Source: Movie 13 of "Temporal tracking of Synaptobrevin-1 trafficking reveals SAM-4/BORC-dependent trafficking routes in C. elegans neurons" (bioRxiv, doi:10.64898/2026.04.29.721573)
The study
The authors film how Synaptobrevin-1 (SNB-1) travels from the cell body into the axon of PLM touch receptor neurons in living, anaesthetised L4 worms. In some experiments, SNB-1 is held in the endoplasmic reticulum and released by feeding biotin; others film it at steady state.

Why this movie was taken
It is the steady-state, wild-type recording for comparison with biotin-released SNB-1. It shows the PLM major neurite in a single two-colour view. Green is SNB-1::eGFP, marking carriers of this synaptic vesicle membrane protein. Magenta is mCherry::RAB-3, a small GTPase associated with synaptic vesicles; overlap looks white. The legend's title says RAB-3 but its text says RAB-27; the listed strain (tbIs227, shared with the other RAB-3 movie) favours RAB-3. The channels were imaged sequentially at 3.2 frames per second; playback is 10 frames per second. Scale bar 5 µm. No clock is printed, and the direction of the cell body is not marked.

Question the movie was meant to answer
At steady state, how do SNB-1 and RAB-3 signals move in the axon, and do they travel together or separately?

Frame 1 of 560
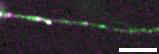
The PLM touch neuron supplies its synapses through a long, thin axon, and this frame catches about 20 µm of that route with its cargo in place. SNB-1 is a transmembrane v-SNARE that vesicles need for fusion, so it must leave the ER and Golgi in membrane carriers. RAB-3 is a lipid-anchored GTPase that binds the outside of synaptic vesicle membranes. In worm neurons, the kinesin-3 UNC-104 carries such cargo outward along axonal microtubules and dynein carries cargo back. Here no SNB-1 is being released in a pulse, so the carriers should be a mixture of new, recycling and returning membrane. The recording tests whether the two proteins share carriers; in earlier PLM recordings about 39% of mobile carriers held both (PMC5716593).

SNB-1 already occupies the whole visible stretch, as discrete puncta joined by fainter signal. Both proteins are concentrated toward one end, where the neurite flares into a bright accumulation. In sister recordings of this neurite the bright cell body lies at that end, so it is probably the cell-body side, although it is unmarked here. One nearby punctum is rich in RAB-3, while several spots farther along are mostly SNB-1, so the two markers are not in a fixed ratio. Overlap at this resolution could still be neighbouring carriers, and sequential imaging can separate the two signals on a moving one.

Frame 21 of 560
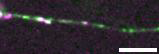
Over about six seconds, the axon's brightest cargo clusters largely stay in place while smaller SNB-1 carriers rearrange between them. The elongated SNB-1 stretch beside the dual-marker cluster resolves within about two seconds into a separate SNB-1-rich punctum and a portion still touching the cluster. This could be a carrier leaving, one membrane dividing, or overlapping carriers drifting apart. The RAB-3-rich punctum nearby and the mixed spot midway along also persist, which supports the earlier idea of paused cargo.

Farther along, a small SNB-1 carrier shows that it can reverse. It separates from an outer SNB-1 spot after about two seconds and runs roughly 1.3 µm toward the bright clusters at about 2 µm/s. It pauses for about a second, then creeps back outward at a little under 1 µm/s and stops beside the spot it left. If the clusters lie on the cell-body side, it ran retrograde and returned anterograde, as expected if one carrier can engage both dynein and kinesin. It shows little RAB-3, but its dim signal could hide a small amount.

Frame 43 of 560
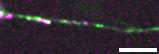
SNB-1 and RAB-3 partly separate over these seven seconds, the clearest sign so far that overlapping signals need not be one shared carrier. At the mixed spot midway along, an SNB-1 punctum emerges after about two seconds and shifts up to 1 µm toward the bright clusters. It drifts back over the next few seconds and sets off again as the interval ends, while the RAB-3-rich punctum stays and loses most of its SNB-1. Two carriers paused together, or one membrane splitting, could explain this. The sustained separation while RAB-3 stays put argues against a sequential-imaging offset. The dual-marker cluster also becomes more polarised, with SNB-1 dominating its near side and RAB-3 the other.

Farther along, the small SNB-1 carrier that had crept back to the outer spot reverses again. It runs about 3 µm toward the clusters in just over two seconds, roughly 1.3 µm/s, and disappears into the nearer SNB-1 spot, which brightens. It can be followed in every frame, so diffusion is unlikely. A second reversal suggests its motors are switched or compete rather than being replaced by a new carrier each time. Whether it fuses with that spot or only parks there is unresolved.

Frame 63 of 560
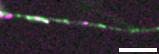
SNB-1 and RAB-3 are rearranging inside the dual-marker cluster, so its polarised layout was temporary and the cluster is not one rigid carrier. The zone that was richest in RAB-3 gains SNB-1 over the last few seconds. By the end, the RAB-3-rich signal lies about half a micrometre back toward the SNB-1 side, with SNB-1-rich membrane between it and the dual-marker tip, which hardly moves. The likeliest explanation is several vesicles packed together and sliding past one another, though remodelling of connected membrane is also possible.

Beyond the cluster, two SNB-1 puncta give way to one brighter spot within a second. Its signal then spreads into weaker puncta and gathers again, too quickly to follow individual carriers or tell fusion from passing. The RAB-3-rich punctum holds its place throughout, while the SNB-1-rich spot beyond it elongates and shifts roughly 0.3 µm away. That stationary neighbour argues against whole-axon drift and again shows SNB-1 moving without matching RAB-3 movement.

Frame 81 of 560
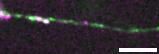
An SNB-1 carrier makes the clearest long run so far, detaching from the SNB-1-rich spot just beyond the RAB-3-rich punctum and travelling toward the bright clusters. The spot first resolves into two puncta. One stays behind, while the other creeps up to the RAB-3-rich punctum, passes it and ends against the tip of the dual-marker cluster. If this is one carrier, it covered about 6.5 µm in under 5 seconds. It peaked at roughly 2 µm/s in mid-run and was slower at both ends, so motor transport is far likelier than diffusion.

The RAB-3-rich punctum dims but holds its place as SNB-1 goes by, so their brief contact was a passing, not shared travel. No comparable RAB-3 signal moves with the carrier, although a faint amount could be missed. Carriers evidently can pass paused cargo, perhaps on another microtubule. Whether this one docks, fuses or merely pauses at the cluster is unresolved, as is the motor.

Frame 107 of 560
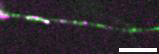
The bright dual-marker cluster keeps exchanging positions internally and also releases cargo over these eight seconds. The SNB-1 carrier that ended its run at the cluster's tip is no longer a distinct punctum about a second later. It may have moved in among the clustered vesicles, but fusion would look similar. About three seconds later, a small SNB-1 punctum leaves the cluster's other end and runs roughly 1.5 µm away from the tip in just over a second, without matching RAB-3. Carriers thus seem to arrive at one side of the cluster and leave from the other, though this need not be the same carrier.

Late in the interval, the RAB-3-rich zone shifts about 0.7 µm away from the tip within roughly two seconds, leaving SNB-1-rich membrane in between. The tip carries both markers and hardly moves. This supports separate, crowded vesicles with unequal protein content.

Between the cluster and the stationary RAB-3-rich punctum, a diffuse mixed stretch gathers into one compact, RAB-3-bearing punctum that begins moving away from the cluster. The neighbouring SNB-1 spot starts in the same direction at about the same time. SNB-1 from the far side also briefly brightens the stationary punctum.

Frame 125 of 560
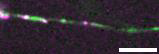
RAB-3-rich and SNB-1-rich membrane separate further within the dual-marker cluster, supporting the view that it is a crowd of unequal vesicles. The RAB-3-rich zone moves about 1 µm away from the tip over roughly five seconds. It reaches SNB-1 signal at the far end, forming a bright dual-marker spot and leaving an SNB-1-dominated stretch behind. The tip keeps both markers and barely moves. Such slow progress could be short motor runs broken by crowding, although signal exchange between neighbouring vesicles could look the same.

Beyond the tip, RAB-3 itself now makes a run. RAB-3-rich signal from the compact mixed punctum moves away from the cluster at about 1 µm/s, leaving fainter mixed membrane behind, and within two seconds reaches an SNB-1 punctum creeping against the stationary RAB-3-rich punctum. That SNB-1 punctum then looks mixed. After a pause of about a second and a half it reverses, covering about 2 µm back toward the cluster in under two seconds while the stationary RAB-3-rich punctum stays. Some RAB-3 may ride back with it, making it a candidate shared carrier, but the signal is too weak to separate from channel leak. Contact with the stationary punctum again does not mean shared travel.

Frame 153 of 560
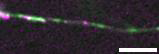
SNB-1 and RAB-3 membrane keep reshuffling inside the crowded cluster, with no net transport there over these nine seconds. The RAB-3-rich zone lies on the tip side of the dual-marker spot midway through, then on the opposite side by the end, while that spot drifts about 0.4 µm back toward the tip. This partly undoes the earlier separation, so it was not steady sorting. The tip barely moves but becomes more SNB-1-dominated, suggesting its vesicles too can exchange. Behind the cluster, an SNB-1 punctum becomes distinct within three seconds and lingers.

Between the tip and the stationary RAB-3-rich punctum, the SNB-1 spot creeps about 0.7 µm toward that punctum over six seconds. It then divides into two parts that rejoin within about two seconds. In the last second the regathered spot reverses and advances about 1 µm toward the cluster, leaving a faint mixed punctum behind. The move can be followed frame by frame at a motor-like speed, so a carrier setting off fits better than several drifting apart. Beyond the RAB-3-rich punctum, a diffuse SNB-1 stretch condenses into one brighter spot without comparable RAB-3, probably carriers gathering at a pause site.

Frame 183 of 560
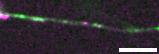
RAB-3-rich membrane now leaves the dual-marker cluster, turning its local reshuffling into net transport. It moves about 2 µm away from the tip over roughly seven seconds, until it meets the brighter RAB-3-rich accumulation at the end of the visible axon, where it can no longer be distinguished. Averaging only about 0.3 µm/s, it could be making short motor runs through crowded membrane. Some SNB-1 overlaps it midway, so the moving material may carry both proteins in unequal amounts.

Most SNB-1 stays behind: the cluster loses about 40% of its RAB-3 signal but only about 10% of its SNB-1. The accumulation and the isolated RAB-3-rich punctum do not dim comparably, so departure explains the loss better than bleaching. The tip holds its position but ends more SNB-1-dominated, and the stretch behind it resolves into two SNB-1-rich parts, one shifting about 1 µm in the same direction over the last three seconds. Separate vesicles leaving at different times fit this better than one rigid carrier.

On the tip's other side, the SNB-1 carrier that had just set off reaches the tip in under a second and fades into diffuse signal. The isolated RAB-3-rich punctum stays put while SNB-1 beyond it briefly separates into two puncta, so SNB-1 again rearranges independently.

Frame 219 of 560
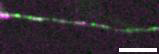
A RAB-3-rich carrier makes a long run without a matching SNB-1 signal, the first such run followed here. In the last four seconds it leaves the outer axon, passes the outer SNB-1 spots, crosses the SNB-1 spots beside the isolated RAB-3-rich punctum and reaches that punctum. It covers about 8 µm at roughly 2 µm/s, so a motor is pulling it toward the clusters, probably retrograde. Where it crosses SNB-1 it looks briefly mixed, but most of the SNB-1 stays behind, so the overlap was a passing. Its arrival lengthens the isolated punctum by about 1 µm on the cluster side.

The cluster's SNB-1-rich part does not follow the RAB-3 that entered the end accumulation. In the first two seconds it shifts roughly 0.5 µm toward the accumulation, condenses into a compact punctum and then parks beside it. Nearby RAB-3-rich membrane therefore need not draw SNB-1 in. The tip stays put but ends more mixed, so its earlier SNB-1 dominance was temporary.

Beyond the isolated punctum, SNB-1 first creeps away, then spreads into two parts: one returns about 1 µm and brightens, while the other remains farther out.

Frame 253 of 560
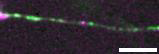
The RAB-3-rich carrier that reached the isolated punctum passes it, reverses, returns and leaves again, all without a matching SNB-1 load. It first advances roughly 2 µm toward the cluster in under two seconds, then comes back about 2.4 µm at 1.3 µm/s and rests against the punctum for some two seconds. It then leaves once more, faster than 2 µm/s. RAB-3-rich signal appears beside the cluster's tip about two seconds later, where it can no longer be told apart. If this is one carrier throughout, it can engage motors of both polarities, as an SNB-1 carrier seemed able to. The isolated punctum stays behind, so it is a separate, parked structure that may briefly hold passing cargo.

SNB-1 moves on its own too. A carrier emerges beside the punctum parked near the end accumulation and runs about 2 µm toward the tip in a little over three seconds, opposite to most longer runs, with little RAB-3. The parked punctum stays. Beyond the isolated punctum, SNB-1 separates into two spots about 1 µm apart, then gathers into one beside it, without RAB-3 following. The tip again becomes SNB-1-dominated.

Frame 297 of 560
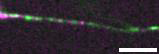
SNB-1 and RAB-3 membrane sort apart again inside the cluster, with little net transport over these 14 seconds. The SNB-1-rich stretch first becomes more mixed. By about seven seconds it resolves into an SNB-1-rich part and a mixed tip, and it ends as a compact SNB-1 punctum with a dimmer, mixed tip about 1.2 µm away. The tip has thus lost its SNB-1 dominance again, as expected if separate vesicles exchange places there. The parked punctum beside the end accumulation lengthens and gains RAB-3, perhaps from vesicles slipping out of that accumulation.

The isolated RAB-3-rich punctum still holds its place while SNB-1 visits it and leaves. Its SNB-1 neighbour spreads and fades, and at about nine seconds the punctum gains SNB-1. Within a second a small SNB-1 punctum emerges on its cluster side, lingers about 1 µm away, then continues toward the mixed spot nearer the cluster. The isolated punctum brightens in SNB-1 again, and by the end SNB-1 lies about 1 µm toward the cluster for a second time. Carriers pausing there and passing on fit best, though the crossing itself is not resolved. Farther out, diffuse SNB-1 gathers at an earlier pause site into a brighter spot with little RAB-3.

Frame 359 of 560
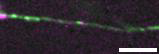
A second RAB-3-rich carrier makes a long run toward the clusters, so the earlier one was not an isolated case. About nine seconds in, it leaves the outer axon and moves about 6 µm in under five seconds, with pauses and a mean near 1.4 µm/s, ending at the SNB-1 spot beyond the isolated RAB-3-rich punctum. No comparable SNB-1 travels with it.

SNB-1 carriers also keep reaching and leaving pause sites. At the start, one leaves the mixed spot between cluster and punctum and travels about 2 µm to the tip. In the last few seconds, SNB-1 beyond the isolated punctum divides, and one part creeps onto it within two seconds. SNB-1 on the punctum's cluster-facing side, already faintly present, then brightens into a compact spot. The carrier has probably slipped past paused RAB-3 membrane, while weaker SNB-1 signals follow from farther out.

Beside the end accumulation, the parked punctum loses its RAB-3 within about six seconds of being strongly mixed and condenses into an SNB-1-rich spot. Its RAB-3 gain was therefore temporary, as expected if vesicles visit rather than fuse. The cluster's two parts swap character, the tip becoming SNB-1-rich and the other part more mixed.

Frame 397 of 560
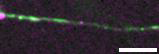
SNB-1 builds up between the cluster and the isolated RAB-3-rich punctum because carriers run in and stop there, without a matching RAB-3 increase. The SNB-1 punctum touching the RAB-3 punctum leaves within two seconds, moving about 1.6 µm to a mixed spot nearer the cluster, so their contact was brief. From about five seconds in, an SNB-1 carrier from the outer pause site makes one of the longest runs here, about 8 µm in five seconds at roughly 1.7 µm/s. It passes the RAB-3 punctum, or hands over to SNB-1 waiting against it, and stops in the same region. Its RAB-3 is no stronger than channel leak. From the other side, a smaller SNB-1 punctum leaves the tip and travels about 1.5 µm to join it. A bright spot forms by ten seconds and two seconds later has become a stretch about 2 µm long, so convergence of several carriers explains the build-up better than one membrane elongating.

The RAB-3 punctum holds its place but ends small and dim, with little SNB-1. The long-parked SNB-1 punctum creeps about 0.8 µm away from the stationary end accumulation, leaving weaker signal behind. The cluster's tip turns mixed midway, then regains SNB-1.

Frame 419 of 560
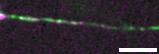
The SNB-1-rich stretch between the cluster and the isolated RAB-3-rich punctum behaves as several carriers rather than one elongating membrane. Within about three seconds it breaks into puncta with unequal marker content, including a mixed spot on its cluster side. It then closes up into a continuous stretch again. In the last second or so, a compact punctum carrying both markers appears beyond the stretch's far end, against the stationary RAB-3-rich punctum, while the SNB-1-rich part stays behind. This is a candidate shared carrier that has just moved out of the stretch by roughly half a micrometre or more, although RAB-3 signal shared with its neighbour or two overlapping vesicles could look the same.

In the cluster, the long-parked SNB-1 punctum shifts about 0.5 µm toward the tip over two seconds, then returns over the next few, while the tip loses its SNB-1 dominance and ends dimmer and mixed. This back-and-forth fits vesicles briefly engaging motors in crowded membrane, with no net transport. Separate SNB-1 signal beside the end accumulation fades, then regathers into a small punctum without much RAB-3.

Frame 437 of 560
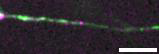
SNB-1 carriers gather beside the parked punctum in the cluster, concentrating SNB-1 without a matching rise in RAB-3. Within a second, the small SNB-1 punctum next to the end accumulation becomes continuous with the parked one. Over the next five seconds the joined signal condenses about 1 µm nearer the tip into one bright SNB-1-rich spot, leaving only dim mixed signal behind. Vesicles crowding together is likeliest, though fusion would look the same. The tip fades as this happens, so its vesicles may have contributed.

The SNB-1 stretch farther along divides again: a mixed punctum separates and creeps about 0.5 µm toward the cluster, while the remaining SNB-1-rich part edges the opposite way. That again favours several carriers.

The candidate shared carrier does not last. Within two seconds it is indistinct and the isolated RAB-3-rich punctum looks more mixed, but the punctum soon becomes RAB-3-rich again. Brief overlap of separate vesicles now seems likelier, and the faint SNB-1 beyond the punctum at the end cannot be traced to it.

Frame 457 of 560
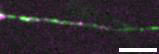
SNB-1 that had gathered in the cluster partly disperses again, so its concentration was temporary. Within about two seconds the bright SNB-1-rich spot draws out toward the end accumulation. By four seconds it has shortened, leaving a separate small SNB-1 punctum roughly 1.5 µm away, near where one sat before the earlier gathering. The RAB-3-rich accumulation stays put. This reversal makes vesicle crowding likelier than fusion, although fusion followed by division would look similar.

In the stretch farther along, the brightest SNB-1 signal shifts about 1.3 µm toward the cluster in just over a second, then largely pauses. That is fast enough for a motor-driven run, but neighbouring carriers changing places could look the same. The stretch joins up, and a mixed punctum separates on its cluster side by about five seconds.

The isolated RAB-3-rich punctum holds its place but turns more mixed. Beyond it, weak SNB-1-rich and mixed puncta replace the faint SNB-1 stretch, too dim and changeable to show whether the two proteins travel together. The two outermost SNB-1 spots barely move.

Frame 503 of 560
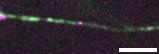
SNB-1-rich membrane shifts toward the cluster's tip over these 14 seconds, reversing the earlier gradient without leaving the cluster. Between about three and five seconds, a spot carrying both markers moves roughly 1 µm in that direction in two seconds. It is a candidate shared carrier, because its RAB-3 is well above channel leak, though two adjacent vesicles would look alike. The SNB-1 then spreads into an even stretch roughly 2.5 µm long by about ten seconds. By the end the brightest SNB-1 lies about 1.2 µm nearer the tip, with a smaller SNB-1 punctum behind, so crowded vesicles trading places probably contribute too.

The stretch farther along repeats its cycle. It divides into SNB-1 puncta, and one of them moves about 2 µm toward the cluster within three seconds. It lengthens toward the isolated RAB-3-rich punctum by about 12 seconds, then condenses into unequal spots, the brightest on its cluster side. RAB-3 does not follow. The isolated punctum stays put and becomes RAB-3-rich again, so its mixed phase was probably a passing SNB-1 visit.

The outermost SNB-1 spot, long nearly still, ends more mixed and about 0.7 µm closer to the cluster, possibly a shared carrier moving or new vesicles arriving.

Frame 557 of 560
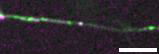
SNB-1 carriers spread and regroup along the axon for another 17 seconds without clear net flow, which fits a steady-state pool. The cluster's SNB-1 spots join within about six seconds, and mixed signal gradually fills the gap to the stretch farther along. That stretch then spreads into dimmer membrane. In the last two seconds an SNB-1-rich punctum separates from its far end and moves about 1 µm outward, stopping roughly 1.5 µm short of the isolated RAB-3 punctum, while other SNB-1 remains near the cluster's tip.

An SNB-1 punctum creeps up to the isolated RAB-3 punctum over the first six seconds and merges with its signal, and the RAB-3 punctum stays mixed for the last eight seconds, ending compact and bright in both markers. The slow approach makes a parked SNB-1 vesicle likelier than a carrier built with both proteins. RAB-3 probably visits as well. From about 11 seconds, faint RAB-3-rich signal moves some 3 µm outward beyond the punctum, then returns to it within about two seconds, with little SNB-1.

The outermost spot lengthens, then condenses into a bright SNB-1-rich punctum, making its earlier reading as a shared carrier less likely.

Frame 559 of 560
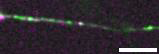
The axon's cargo mostly holds its positions over this last 0.6 seconds, too short for another clear run. The isolated RAB-3 punctum remains compact and bright in both markers, and the SNB-1-rich punctum about 1.5 µm short of it stays put, so they have not exchanged cargo visibly. SNB-1 in the cluster resolves slightly into a stretch and a brighter spot, but this is within the earlier flicker. The outermost SNB-1 spot extends a few tenths of a micrometre toward the cluster in the final frame, perhaps the start of a carrier's departure, though one frame cannot establish it.

Taken together, the recording shows SNB-1 carriers and RAB-3-rich carriers each making long, motor-speed runs without a matching signal from the other protein. Both kinds paused, reversed and passed membrane that stayed behind. Most of the longest runs headed toward the clusters, probably toward the cell body. Overlap was common, but no long run clearly carried both markers. Some carriers therefore differ in content, while shared ones remain possible and the motors unidentified.

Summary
The PLM axon moves synaptic vesicle proteins in membrane carriers that make runs of about 1–2 µm/s between long pauses. In worm neurons generally, UNC-104 and dynein drive such transport. Over about 175 s, SNB-1 carriers made followed runs of roughly 6 µm (21–25 s) and 8 µm (117–122 s), both passing a parked RAB-3-rich punctum. RAB-3-rich carriers ran about 8–10 µm (64–70 s) and 6 µm (101–106 s) without matching SNB-1; the first then returned about 2.4 µm and left again. Most of the longest runs headed toward the bright clusters. Sister recordings place the cell body at that end, so these were probably retrograde; shorter runs went both ways.

The dual-marker cluster kept rearranging, probably as crowded vesicles of unequal content. RAB-3-rich membrane left it at about 48–57 s and reached the accumulation at the end of view, while most SNB-1 remained. From about 112–124 s, SNB-1 built up between the cluster and the isolated RAB-3 punctum as carriers converged there, then repeatedly divided and regrouped.

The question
The movie answers this partly. SNB-1 and RAB-3 often overlap while parked, but each can also travel alone. The best evidence is the SNB-1 runs in frames 63–81 and 375–391 and the RAB-3-rich runs in frames 207–245 and 325–340, which sequential imaging cannot explain because the other marker stays absent along the path. Candidate shared carriers (frames 116–122 and 466–473) are short and unproven, and weak RAB-3 on an SNB-1 punctum cannot be told from channel leak in this compressed file. Earlier PLM recordings found both proteins on about 39% of mobile carriers (PMC5716593), so separate and shared carriers are both expected. One crowded axon cannot give the fraction.

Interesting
1. The isolated RAB-3-rich punctum persists almost in place while SNB-1 repeatedly visits, and a RAB-3-rich carrier passes it, returns and rests there. It may be a capture site or stalled organelle. Its slow shift of about 0.8 µm resembles that of the axon's bend and the end accumulation, so it is probably drift. Persistence is fairly certain, function is not. Correlative electron microscopy and photobleaching could test its structure and turnover.

2. The cluster starts rich in both markers but becomes mostly SNB-1-rich. Its RAB-3 falls by about 40% within ten seconds as RAB-3-rich membrane leaves, while the end accumulation and isolated punctum do not dim comparably, so departure is likelier than bleaching. Later dimming of RAB-3 elsewhere may include bleaching. Selective departure is moderately certain; RAB-3 detaching from membrane remains possible. Photoconverting RAB-3 and using GTP-locked RAB-3 could separate these explanations.

3. Individual carriers reverse within seconds: an SNB-1 carrier in frames 8–28 and a RAB-3-rich one in frames 219–242. Both can be followed almost frame by frame, so engagement of opposing motors is plausible with moderate confidence, although exchange of carriers at a contact cannot be excluded. Sparse photoactivation would identify single carriers, and partial-loss unc-104 and dynein mutants would test motor dependence.

